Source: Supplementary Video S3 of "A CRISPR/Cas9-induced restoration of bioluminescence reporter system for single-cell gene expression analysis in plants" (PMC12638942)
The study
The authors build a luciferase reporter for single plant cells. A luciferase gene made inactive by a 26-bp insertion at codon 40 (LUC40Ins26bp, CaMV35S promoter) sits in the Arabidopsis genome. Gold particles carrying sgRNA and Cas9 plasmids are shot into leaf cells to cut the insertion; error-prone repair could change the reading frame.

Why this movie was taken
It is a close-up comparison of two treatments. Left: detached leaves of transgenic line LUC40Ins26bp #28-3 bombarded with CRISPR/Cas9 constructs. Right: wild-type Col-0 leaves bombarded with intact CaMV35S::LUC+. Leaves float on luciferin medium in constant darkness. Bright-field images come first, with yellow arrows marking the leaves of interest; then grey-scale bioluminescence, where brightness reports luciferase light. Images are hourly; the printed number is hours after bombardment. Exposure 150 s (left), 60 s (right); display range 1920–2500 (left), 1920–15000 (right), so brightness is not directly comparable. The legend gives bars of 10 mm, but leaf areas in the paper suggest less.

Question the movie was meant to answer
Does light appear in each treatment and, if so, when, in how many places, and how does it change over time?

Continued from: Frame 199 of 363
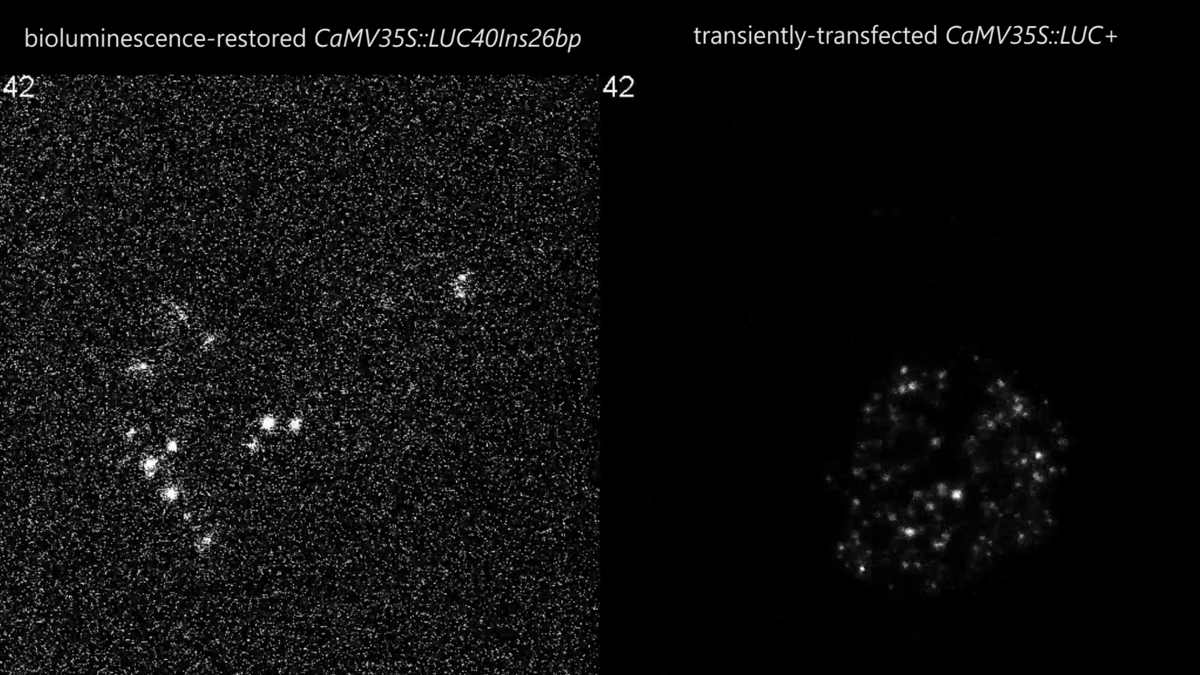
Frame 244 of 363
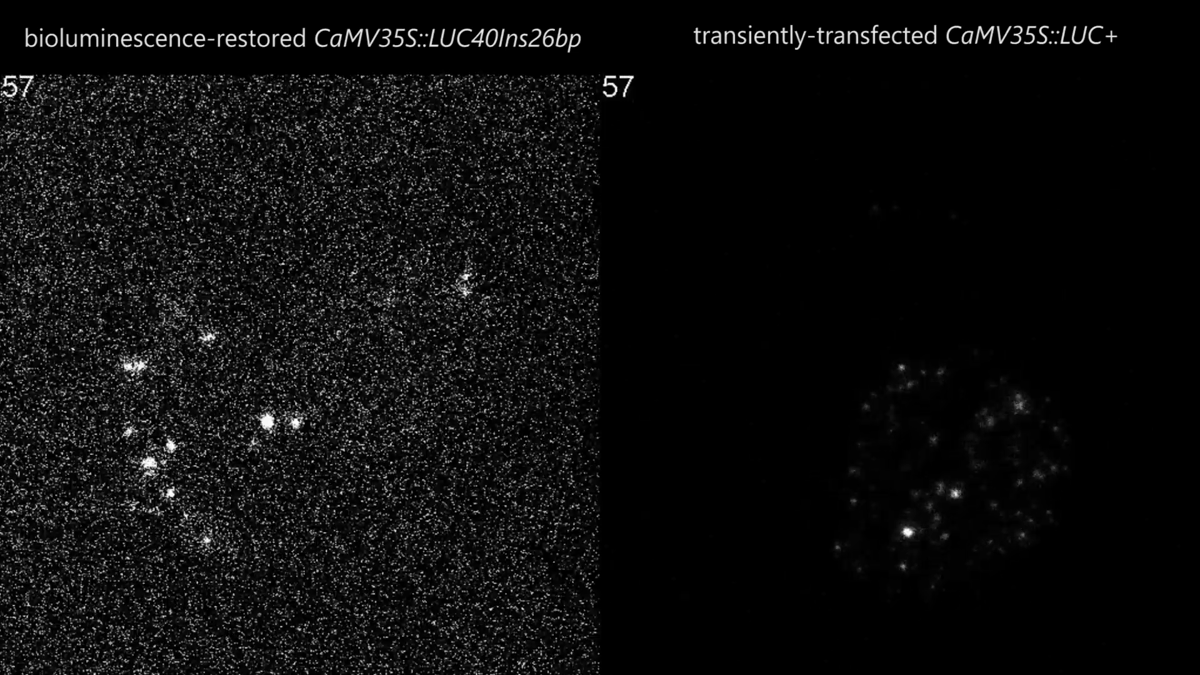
Restored luciferase now persists in a stable core of #28-3 cells, with gains and losses around it. The central pair hardly changes from 42 to 57 h, as expected if a repaired chromosomal gene keeps replacing enzyme, although display clipping could hide changes in its brighter member. The source near the paler leaf's midrib, already seen in several earlier spells, strengthens again by 45 h, fluctuates, is clear at 54 h and falls close to noise at 57 h. Repeated multi-hour signals at one spot argue against noise; changing expression, ATP or luciferin supply could modulate it without reversing an edit. The inner source beside the central pair and the petiole line nearly vanish. In the upper left pair, the member that had faded recovers, dips at 51 h and nears its early brightness by about 55–58 h, while its partner changes little. Such independence suggests that the two cells are controlled separately rather than sharing one fluctuating supply.

Most wild-type cells continue losing light, including a once-bright cell near the lateral margin. One lower cell instead strengthens, overtaking the central cell, which dims after about 50 h. Some plasmid-bearing cells therefore still sustain luciferase production, so transient expression does not end on a common schedule.

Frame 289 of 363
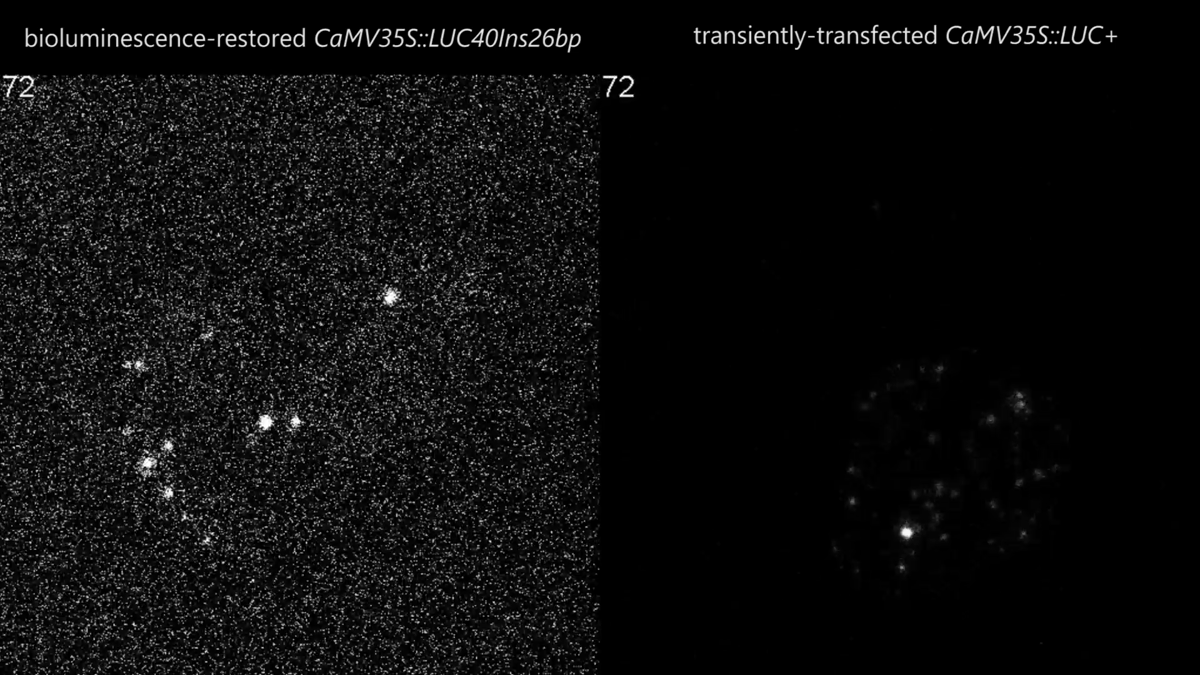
Restored luciferase activity surges in one #28-3 cell three days after bombardment. The source near the paler leaf's midrib recovers modestly by 59 h, falls close to noise at 65 h, strengthens by 69 h and is among the brightest by 72 h. It keeps the place, allowing for slow leaf drift, of the light first seen at 11–13 h, so it is probably one cell that neither died nor lost its repair. Because light preceded the surge by days, a first repair is an unlikely cause. Renewed transcription, better luciferin entry or ATP supply, repair of a further copy, or a newly active neighbour are possible; in duckweed, cellular conditions have been proposed to change luminescence even at constant luciferase [PMC12235419]. Meanwhile the distant double fades almost to noise at 71–72 h, one member of the upper left pair weakens, and a small lower source clear at 63–67 h declines. The central pair persists; its smaller member dips at 66–69 h and recovers by 70 h.

In wild type, most cells keep fading, including the central cell, now faint, and the neighbouring leaf is almost dark. The lower cell alone stays intense, so a few plasmid-bearing cells probably retain active templates.

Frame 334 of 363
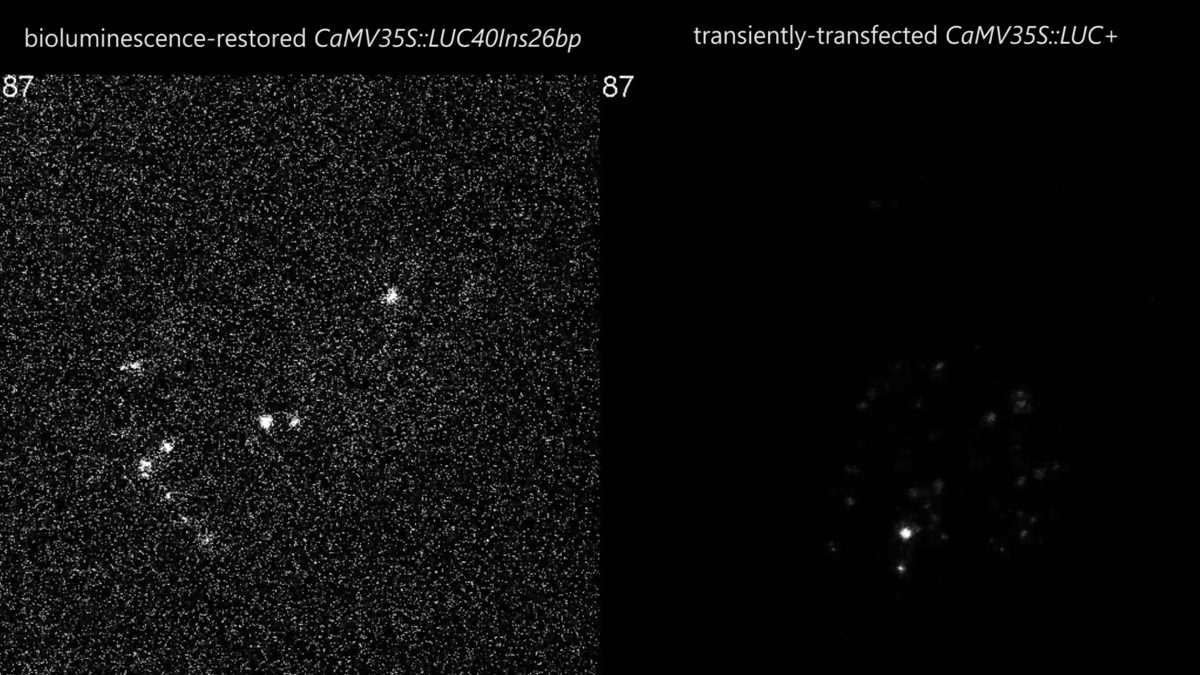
Restored luciferase is now mostly maintained in the established #28-3 cells, with no convincing new ones from 72 to 87 h. The cell that surged stays bright but rises no further. The larger cell of the central pair looks steady within display clipping, while its smaller partner nearly vanishes at 77–79 h and recovers by 82 h. Such a local, reversible dip is better explained by changing transcription, ATP or luciferin supply than by loss of the repaired gene. The upper left pair likewise strengthens to about 82 h, then weakens. Faint light also returns where the distant double had faded, from 74 to about 84 h, so that earlier fade-out was probably a drop below detection, not cell death. Two sources in the lower left cluster decline.

In wild type, most plasmid-bearing cells fade slowly or hold at a low level. The intense lower cell persists, and a small source just below it strengthens by 87 h, so a minority still make luciferase, probably from surviving templates.

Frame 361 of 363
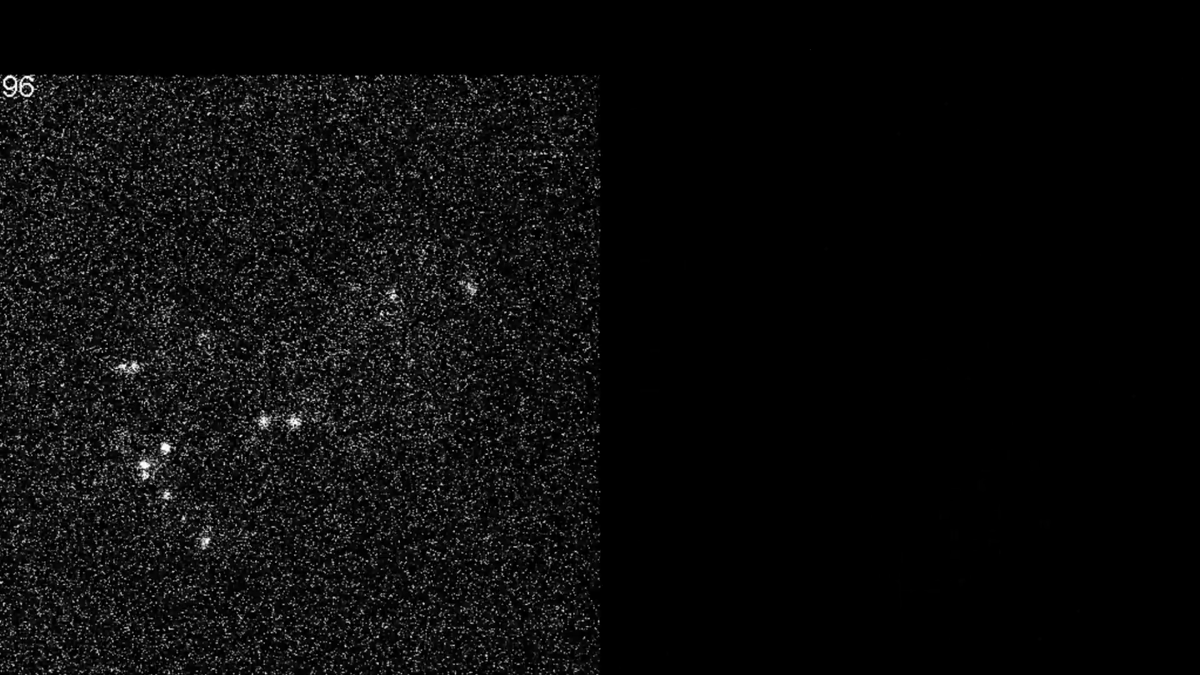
Restored luciferase activity is being redistributed among the #28-3 cells rather than dying out. The late-surging cell stays bright to 90 h, dims from 91 h and is weak by 96 h. Light meanwhile returns where the distant double lay, hinted at from 93 h and clear at 96 h. The larger central cell also dims from about 91 h, nearly matching its partner by 96 h, while the lowest cluster source fluctuates and ends bright. A faint source above the lower left cluster is a long-lived cell, lit since about 13 h and now close to noise. These opposite trends fit cell-specific changes in transcription or metabolism acting on repaired genes, though the movie does not sequence any edit. The paler leaf's whole blade also glows slightly more than before, more like endogenous leaf luminescence than restored luciferase.

In wild type, one lower cell remains intense through 95 h, while the small source below it is dimmer from 88 h. Another, beside the midrib toward the leaf base, nearly dark at 77–82 h, keeps strengthening to about 93 h, so some plasmid-bearing cells can still recover after three days. Most others are faint. At 96 h the panel is black and its title and clock are gone, so the display has ended; this does not show that these cells went dark.

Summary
Gold particles deliver plasmid DNA to scattered leaf cells, and luciferase light reports each cell's active enzyme, provided luciferin, oxygen and ATP are available. Wild-type cells only have to express intact LUC+. Dozens were luminous by 1 h, and light rose steeply to 3 h. From 3 to 8 h some cells dimmed while others rose, then most declined, steeply until about 37 h, as expected when plasmid expression falls and enzyme turns over. A few held out, one staying intense through 95 h, and at least one recovered after 77–82 h.

In #28-3 cells, Cas9 and sgRNA must first be made, and cutting followed by suitable repair must then restore the chromosomal reading frame. No source stood out at 3 h. One was clear at 8 h, about seven at 14 h, thirteen at 20 h, sixteen or seventeen from 42 to 57 h and about fourteen at 96 h. Membership changed little after about 41 h, but brightness did: several cells faded and returned at the same place. Light lasted days, consistent with repaired genes replacing enzyme, but individual output was unsteady.

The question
Light appears in both treatments. In wild type it is present by 1 h (frame 76), in dozens of places, spreads and brightens by 3 h (frame 82), then mostly declines (frames 133 and 244). In #28-3 it is absent at 3 h, hinted at from 6 h, first clear at 8 h (frame 97), and reaches about sixteen places by 42–57 h (frames 199 and 244), all but three in the arrowed leaf, with most still detectable at 96 h (frame 361).

The movie answers timing and general course clearly, but number only partly: halos and clipping merge wild-type cells, and noise hides weak #28-3 cells. It has no control of its own and no sequencing, so it does not itself prove editing. The study's companion control movie supports that reading: over 29–92 h, #28-3 dishes given sgRNA or Cas9 alone show almost no bright points, and one given nonsense constructs only a handful, against dozens with the full set. The wild-type panel is blank at 96 h.

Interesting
Some putatively edited cells go dark and relight. One near the paler leaf's midrib was lit at 11–13 h, lost at 14–18 h, fluctuated from 20 h, was near noise at 57 and 65 h, among the brightest at 72–90 h, and weak by 96 h. Transcription, ATP or luciferin supply may vary within a cell whose edit endures; in duckweed, cellular conditions have been proposed to change luminescence even at constant luciferase [PMC12235419]. The fluctuation is clear; that it is one cell is likely. Co-imaging a constitutive second luciferase and an ATP sensor would help.

Several restored sources are close pairs, including the distant double and upper left pair. In both, the second point lit about 8 h after the first, and in the upper left pair one member later faded while the other held. One particle cluster may have hit neighbouring cells, or luciferase may have moved between them; independent fading favours separate edits. Pairing is fairly sure, its cause unknown. Higher-magnification imaging with a nuclear-localized co-delivered marker, then genotyping each cell, could decide.

One wild-type cell stays intense for days while its neighbours fade, and others rebound late. Plasmid may persist, escape silencing or integrate. The persistence is clear, the mechanism a guess. Tagging plasmid DNA, testing silencing-deficient mutants, and checking isolated cells for integration would separate these.

